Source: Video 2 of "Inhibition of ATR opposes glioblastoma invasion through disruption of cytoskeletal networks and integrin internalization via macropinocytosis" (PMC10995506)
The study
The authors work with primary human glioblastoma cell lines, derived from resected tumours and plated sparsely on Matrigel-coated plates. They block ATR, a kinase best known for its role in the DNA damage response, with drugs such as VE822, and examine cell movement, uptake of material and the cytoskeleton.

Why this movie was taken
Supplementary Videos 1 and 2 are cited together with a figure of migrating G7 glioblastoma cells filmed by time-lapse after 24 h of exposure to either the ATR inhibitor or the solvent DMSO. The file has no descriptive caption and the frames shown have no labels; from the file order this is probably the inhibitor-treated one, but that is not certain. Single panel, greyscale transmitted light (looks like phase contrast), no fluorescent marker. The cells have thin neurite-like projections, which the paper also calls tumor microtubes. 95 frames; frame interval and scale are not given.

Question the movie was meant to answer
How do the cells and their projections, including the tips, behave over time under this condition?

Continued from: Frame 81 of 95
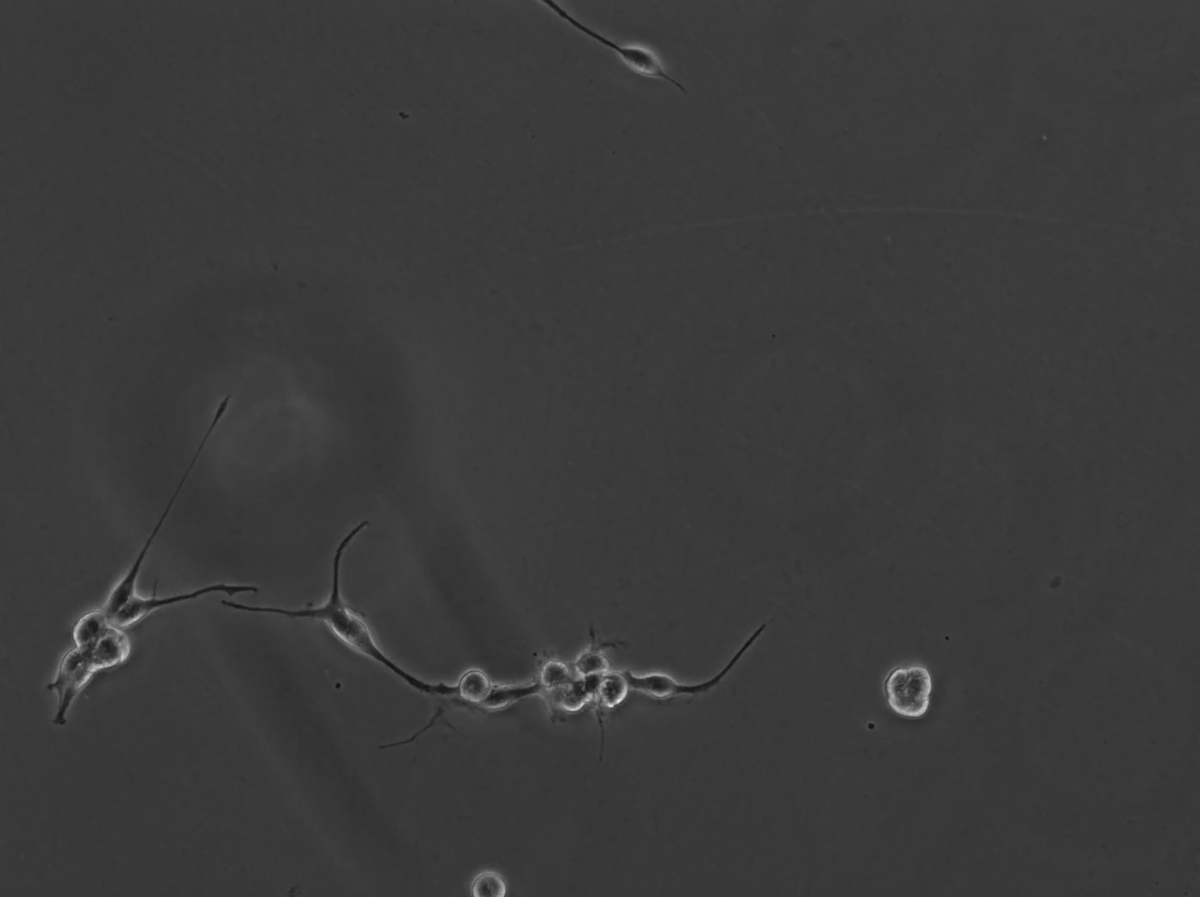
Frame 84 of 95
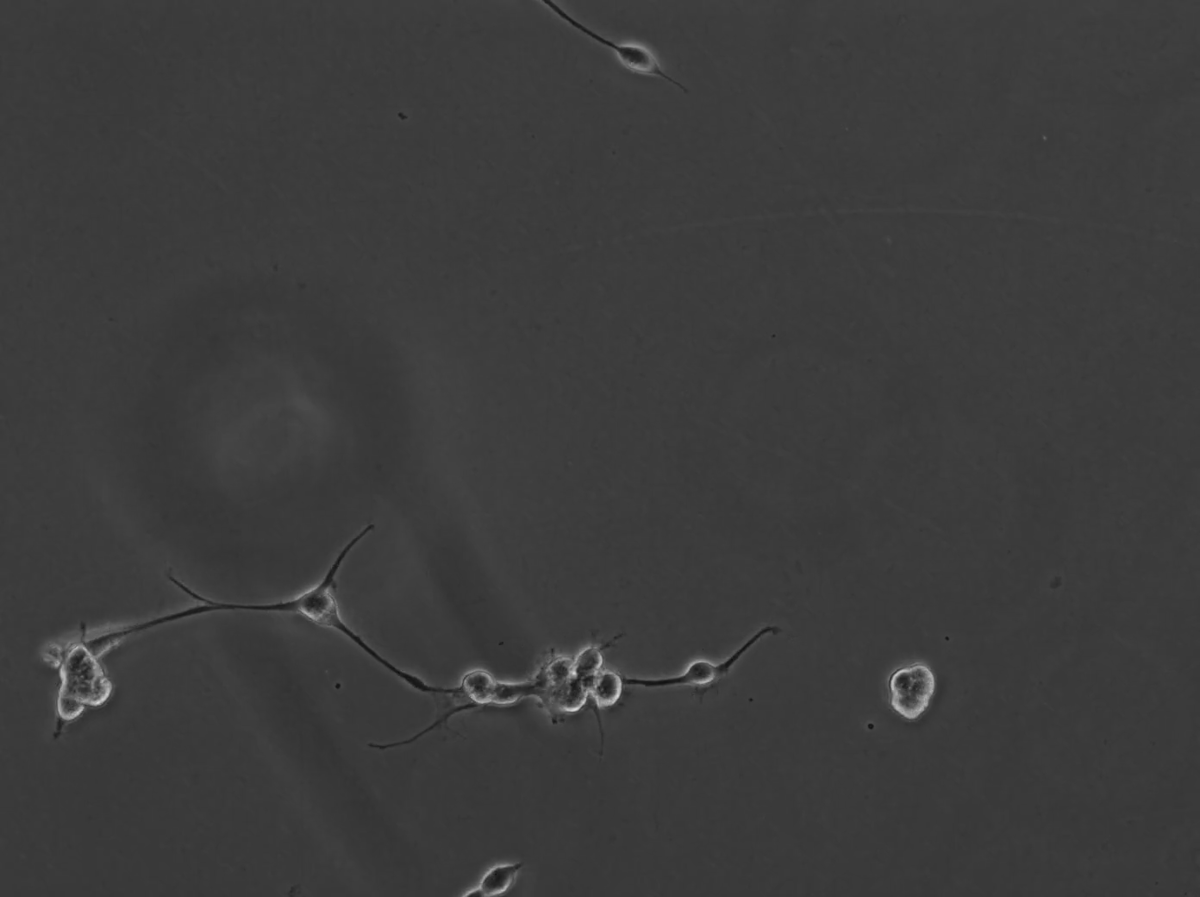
The star-shaped group loses its longest-held anchor just as it connects with the cluster. Its upper arm, thinned earlier as the body left it, collapses to a stub within one frame interval. A faint trace along its old path may be membrane left on the matrix. The remaining bodies then round and pack into a tight mass with a shrinking foot. The body nearest the lost arm is a small sphere at first, and a blebbing bulge appears beside the mass by the last frame. Contraction, weakened adhesion or a division hidden in the mass would all fit.

The cluster-facing arm survives, and the leader's branch grows along it until the two look continuous. A free tip then splays aside, so at least part of this join is overlap or adhesion; fusion is unsupported. The leader's body settles into its branch point, keeping both branches.

On the cluster's other side, the body moves faster than its slowly advancing tip, leaving a thin rear process. The sphere at the lower edge becomes two blebbing bodies within one frame interval; one frame later both are smooth, and the visible one elongates with a new process. This is very probably a division followed by immediate respreading. The follower stays round, while the isolated rosette's four lobes become less distinct.

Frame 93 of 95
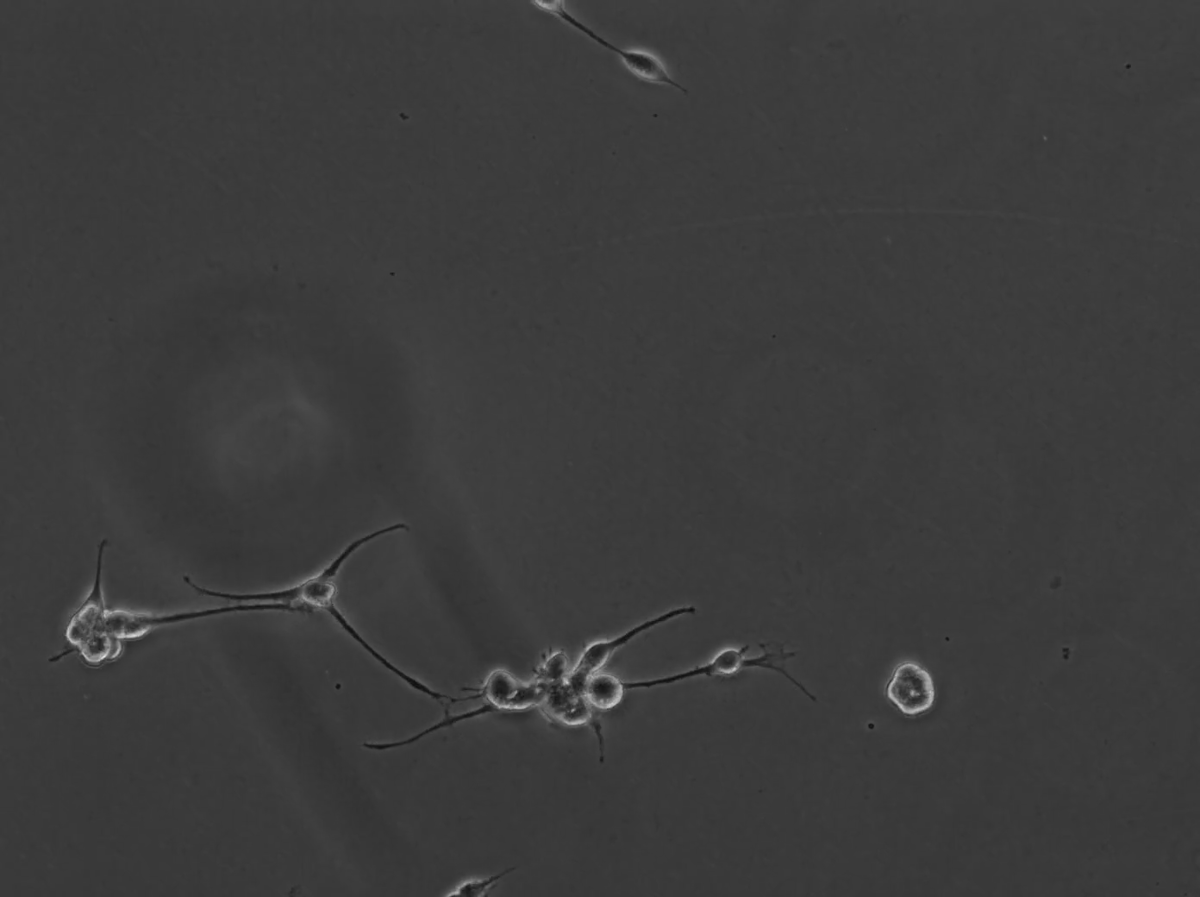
The star-shaped group and the leader turn out to be joined by overlapping processes, not by one continuous tube. Their shared stretch unzips late in the interval, progressively toward the leader's body, leaving two parallel shafts: the leader's branch ends in its own free tip, while the group's arm runs on to the leader's body. Tension probably peeled them apart, since the group's arm straightens as the group's mass shifts toward it. One body enters this arm. The group has also regrown an upper process, quickly replacing its lost anchor, and a small foot reappears.

The leader stays at its branch point while its other branch lengthens. In the hub, a cell builds a new process and then slides into its base, repeating the tip-then-body sequence, as the follower shifts slightly back. The arm toward the round cell bends away, then splays into fine twigs as its body creeps forward, probably actin-driven exploration. A second body enters view behind the edge cell, supporting a shared track. The rosette stays compact.

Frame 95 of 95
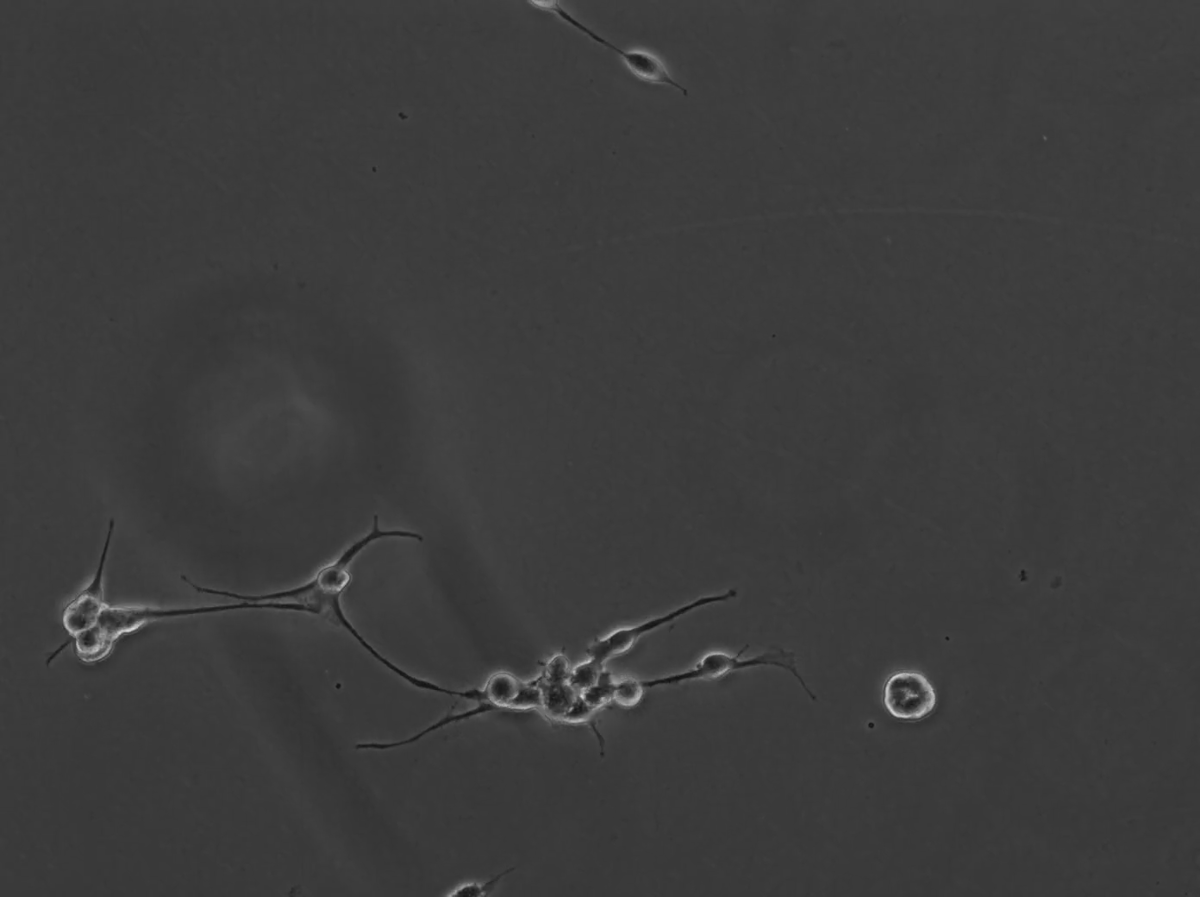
A large rounded cell in the hub breaks up its smooth outline within one frame interval, becoming lobed, and a smaller round body then sits at the hub's edge with irregular dark bodies behind it. Mitotic exit with cortical blebbing is the likeliest reading, because two cells earlier in this movie passed through the same sphere, blebs and two smooth bodies and then respread. Here the movie ends before respreading, so apoptotic blebbing is not excluded.

Just above, the hub cell's new process advances steadily and its body follows outward. The leader's body edges into its other branch, whose tip bends while a short spike sprouts at the bend, probably fresh actin growth testing another direction. Its lower process bows and its end thickens toward the follower, so it is probably under less tension. In the arm toward the round cell, the body slips hubward while the twigs thin out around a fixed longest tip. The star-shaped group's upper process lengthens, and the rosette rounds up.

The cells end still extending, branching, reversing and probably dividing. If ATR is inhibited, these activities persist; whether they are slower or less stable needs a matched control.

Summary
These glioblastoma cells move by sending out a thin process, anchoring its tip and sliding the body along it; in other systems actin drives the tip, actomyosin moves the body and microtubules support the shaft. By frames 13–37 a compact cluster had spread into long arms carrying spindle-shaped bodies, and by frame 47 one cell had travelled several body lengths to the star-shaped group. Tips often held while bodies slid out and back, so anchorage and body transport were partly independent. Attachments were then lost one after another: rear processes let go by frames 53 and 59, and the cluster's two longest arms collapsed by frames 62 and 65. Some of this loss belongs to the cell cycle. Cells rounded and very probably divided in the hub (frames 54–57), at the end of the collapsed arm (62–65) and at the lower edge (80–83), with another likely at frames 93–95. One probable daughter respread as the new leader by frame 71, forked by frame 76 and moved its body into the branch point by frame 84. The star-shaped group lost and rebuilt arms between frames 78 and 93. At frame 95 the cells were still extending and branching, with many outward moves having been reversed.

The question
The movie answers partly. Under this condition the projections grow, fork, anchor and retract repeatedly. Tips advance, hold for many frames, then slip or detach, and collapse often takes a single frame interval (frames 33, 62, 63, 78, 82). Bodies follow tips (frames 13–47) but also slide back (frames 30, 53). Lost arms are replaced (frames 71, 81, 93). The movie does not show whether ATR inhibition causes any of this: treatment, interval and scale are not given. The companion movie S1 has the same number of frames and is also unlabelled. Its cells are flatter and mostly steadier: outlines ten frames apart fail to overlap by about 26%, against 39% here. Thin cells inflate this figure, and each movie is one field. This movie is therefore the more restless of the two. If the inhibitor slows movement, the file-order guess could be reversed; if it weakens adhesion, the guess could stand. Cells divide in S1, and very probably here, so neither condition abolished protrusion or division.

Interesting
First, sudden arm loss probably has more than one cause. The arm lost at frame 62 and the process lost at frame 80 were each followed within two to three frames by a blebbing pair of bodies, then respreading; S1 shows the same sequence in clear divisions. Human neuroepithelial cells likewise withdraw a long process for mitosis and regrow one afterwards (PMC5290330). Other collapses (frames 33, 63, 78) had no visible division, and failing tip adhesions may explain them. Confidence is fairly high for the divisions, low for the adhesion cause. Histone and paxillin reporters, with matched DMSO cells, would separate the two.

Second, the isolated round cell changes from repeated single lobes (frames 5–33) to a body with internal borders and a four-lobed rosette (clear at frames 76–81), then compacts, never spreading. Its outline area grows by about a third. It could be several small cells, perhaps formed by division without spreading, a blebbing cell or abnormal mitosis; I slightly favour small cells. Membrane, histone and caspase reporters would distinguish these.

Third, apparent connections between groups are temporary: one formed by frame 37 was withdrawn by frame 47, and another unzipped by frame 93. At least the later one was largely overlap rather than a fused tube; I am fairly confident. Two-colour membrane labelling and dye transfer would test continuity.

